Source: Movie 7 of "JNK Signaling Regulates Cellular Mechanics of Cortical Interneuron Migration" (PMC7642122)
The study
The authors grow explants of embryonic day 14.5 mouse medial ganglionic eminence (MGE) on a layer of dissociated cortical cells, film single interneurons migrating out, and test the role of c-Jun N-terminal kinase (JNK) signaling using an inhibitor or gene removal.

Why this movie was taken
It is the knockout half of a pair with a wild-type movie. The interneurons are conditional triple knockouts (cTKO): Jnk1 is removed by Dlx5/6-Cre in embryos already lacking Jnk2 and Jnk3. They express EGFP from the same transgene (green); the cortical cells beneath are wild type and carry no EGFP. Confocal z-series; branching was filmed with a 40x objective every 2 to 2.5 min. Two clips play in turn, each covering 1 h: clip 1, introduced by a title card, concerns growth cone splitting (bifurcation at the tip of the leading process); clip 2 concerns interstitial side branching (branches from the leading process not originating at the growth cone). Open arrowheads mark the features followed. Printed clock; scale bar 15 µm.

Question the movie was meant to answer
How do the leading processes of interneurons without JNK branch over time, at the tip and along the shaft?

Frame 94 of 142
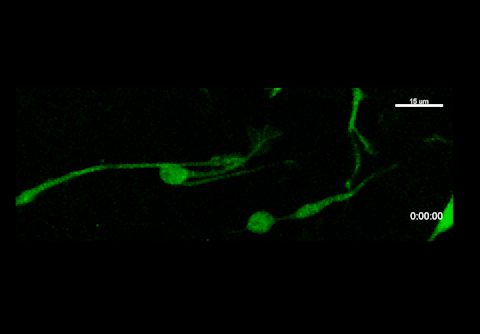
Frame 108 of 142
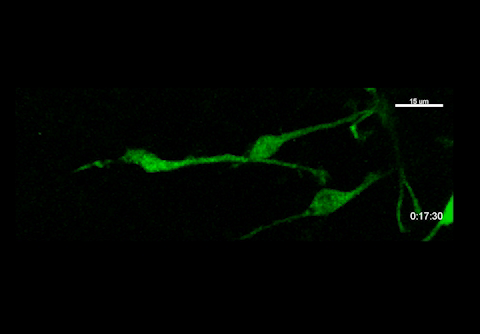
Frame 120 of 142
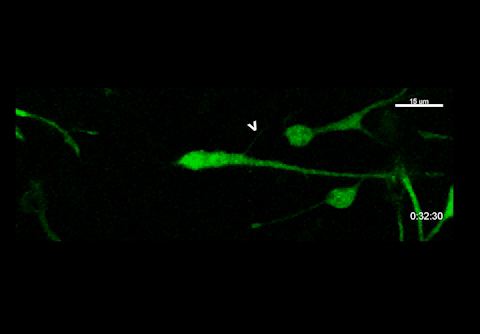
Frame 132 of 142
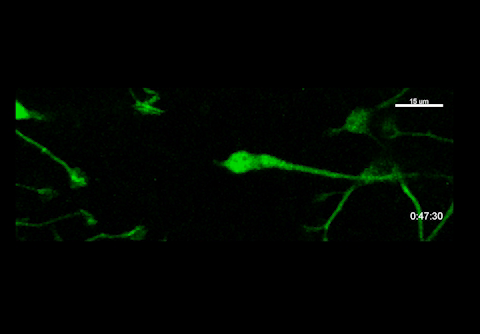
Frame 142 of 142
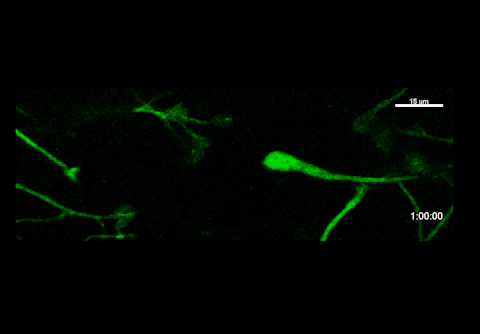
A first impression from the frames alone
A stalled knockout interneuron throws a large branched growth cone out of its rear, possibly a contact-triggered reversal. Seen: this cell's leading tip reaches other neurites by about 7:30 to 17:30. Its soma then stays nearly in place and its long trailing process shortens by 37:30. By 42:30 a many-fingered fan extends from the rear of the cell body. By 47:30 it is a branched arm leading away, and by 52:30 to 1:00:00 it is one thick shaft. Known: migrating interneurons can turn by making a new leading process from the cell body or a trailing process. Inference: contact at the front may have stalled the cell and released a new leading process at the opposite pole, as in contact inhibition of locomotion. If so, repolarisation takes about 5 min and does not need interneuron JNK. The soma is blurred from 47:30 and the final arm looks separate from the marked cell's process, so ownership is uncertain.

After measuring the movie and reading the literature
Fan behind a knockout neuron, owner uncertain
A many-fingered growth tip appears within minutes behind one migrating brain cell that lacks JNK, but the movie cannot say whether that cell made it or another cell's process was passing by, and the cell is never seen to reverse.

The tests that would decide this finding cannot be run on the published movie, and the one that could be run did not favour it. The claim needs proof that the fan belongs to the cell in front of it, that the cell body later follows the new arm, and that contact causes it. Ownership is undecided, following was seen in 0 of 1 cells, and cause is untested.

What is seen is one event. At 37:30 an unmarked knockout interneuron is compact with a thin trailing process. At 40:00 a fan lies behind it, by 42:30 it has many fingers, and by 52:30-60:00 it is one thick shaft. Rear area rises from 2 to 80 um2 in three intervals, and a neighbouring region barely shifts, so it is not drift. Around 42:30 a neck joins the fan to the tapered rear of the cell body.

Several measurements go the other way. Continuity from the arm to the marked cell's leading process is identical to that from the arm to the soma at 42:30-45:00. At 60:00 it drops to 7 towards the blurred soma but stays at 51 towards the marked process. The arm ends brighter than this soma ever was, although a focus shift contributes. In the other clip of the same movie, a growth cone ends up as a fan behind a soma with a stalk on the opposite side, which looks like a crossing process. I therefore put soma ownership at 0.5, a crossing process at 0.35 and a branch of the marked cell at 0.15.

The contact story is weaker still. The soma moved about 7 um forward as the fan appeared, its trailing process had been growing since about 5:00, and front contact began over 30 minutes earlier. The marked cell met the same neurites and continued. Movie 8 shows the same field for 12.5 more minutes, and no cell body enters the visible arm. A wild-type cell in Movie 8 turns away from its retracting leading process, so turning is not special to knockouts here.

The source paper does not report the event in the text and figures I read, including Figs 2, 4, 5 and extended-data Fig 1-1. The nearest paper I opened, PMC10695954, already describes soma/swelling branches that redirect or reverse MGE interneurons, and PMC11412908 reports short reversals in control cells. What remains is at most one possible example in a JNK-knockout cell. Uncropped single z-planes from 37:30 to beyond 1:15:00 would settle it.

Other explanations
1) Another cell's process crossing over or under the soma (about 0.35). For: in clip 1 at 52:30-1:02:30 a growth cone near the marked leading process ends as a fan behind that cell's soma, with a stalk on the opposite side; it is best read as a crossing process, though a branch is not excluded. The field is crowded with out-of-focus processes above, and the final arm is bright and fades upward towards them. Against: no stalk is resolved at 40:00 and the neck tapers from the soma.
2) Branch of the marked cell's leading process (about 0.15). For: a check continuity stays at 51 or more from 50:00 to 60:00; similar brightness. Against: a dim gap below that process from 60:00, and the neck at 42:30-45:00 lies at the lower soma.
3) Contact-triggered reversal (about 0.05; needs soma ownership). For: contact precedes the fan. Against: delay over 30 min, forward soma step, earlier trailing-process growth, and the marked cell meets the same neurites yet keeps going. One event, no comparison group.
4) Focus shift explains the soma's fading (likely, additional): the upper-cell region dims from 23.5 to 8.2 while the arm and marked cell brighten. It does not explain the fan.

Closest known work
Nearest: PMC10695954 (opened). In migrating MGE interneurons in co-culture, new branches form from the soma/swelling compartment, the centrosome selects a new leading process, the nucleus follows and the old process retracts, including polarity reversals. Same: cell type, assay type, soma-derived branch (if the owner is right). Differs: followed to completion with centrosome/cilium markers; no JNK loss.
PMC11412908 (opened): control MGE cells show frequent, very short polarity reversals in co-culture; active PAK3 prolongs them. Differs: nuclear direction, not a rear fan.
PMC3236753 and PMC4398973 (abstracts only): multidirectional interneuron migration; contact inhibition in hemocytes.
Left as new: at most one possible example of soma/rear branching in a JNK-knockout interneuron, owner unproven.

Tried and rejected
Splice or repeats and lateral drift: rejected. Saturation: 46-65 pixels per frame, including printed text. A check path values for frames 130-142 missed the arm; redone with a corrected endpoint in a check, which did not favour soma ownership over the marked process. 'Soma stays nearly in place': wrong at the critical step. 'Repolarises in 5 min': only the protrusion is that fast. 'Does not need JNK': not shown by one cell of uncertain ownership. Soma tracking failed after 47:30. My earlier ownership estimate of 0.7 was lowered to 0.5 after checks.

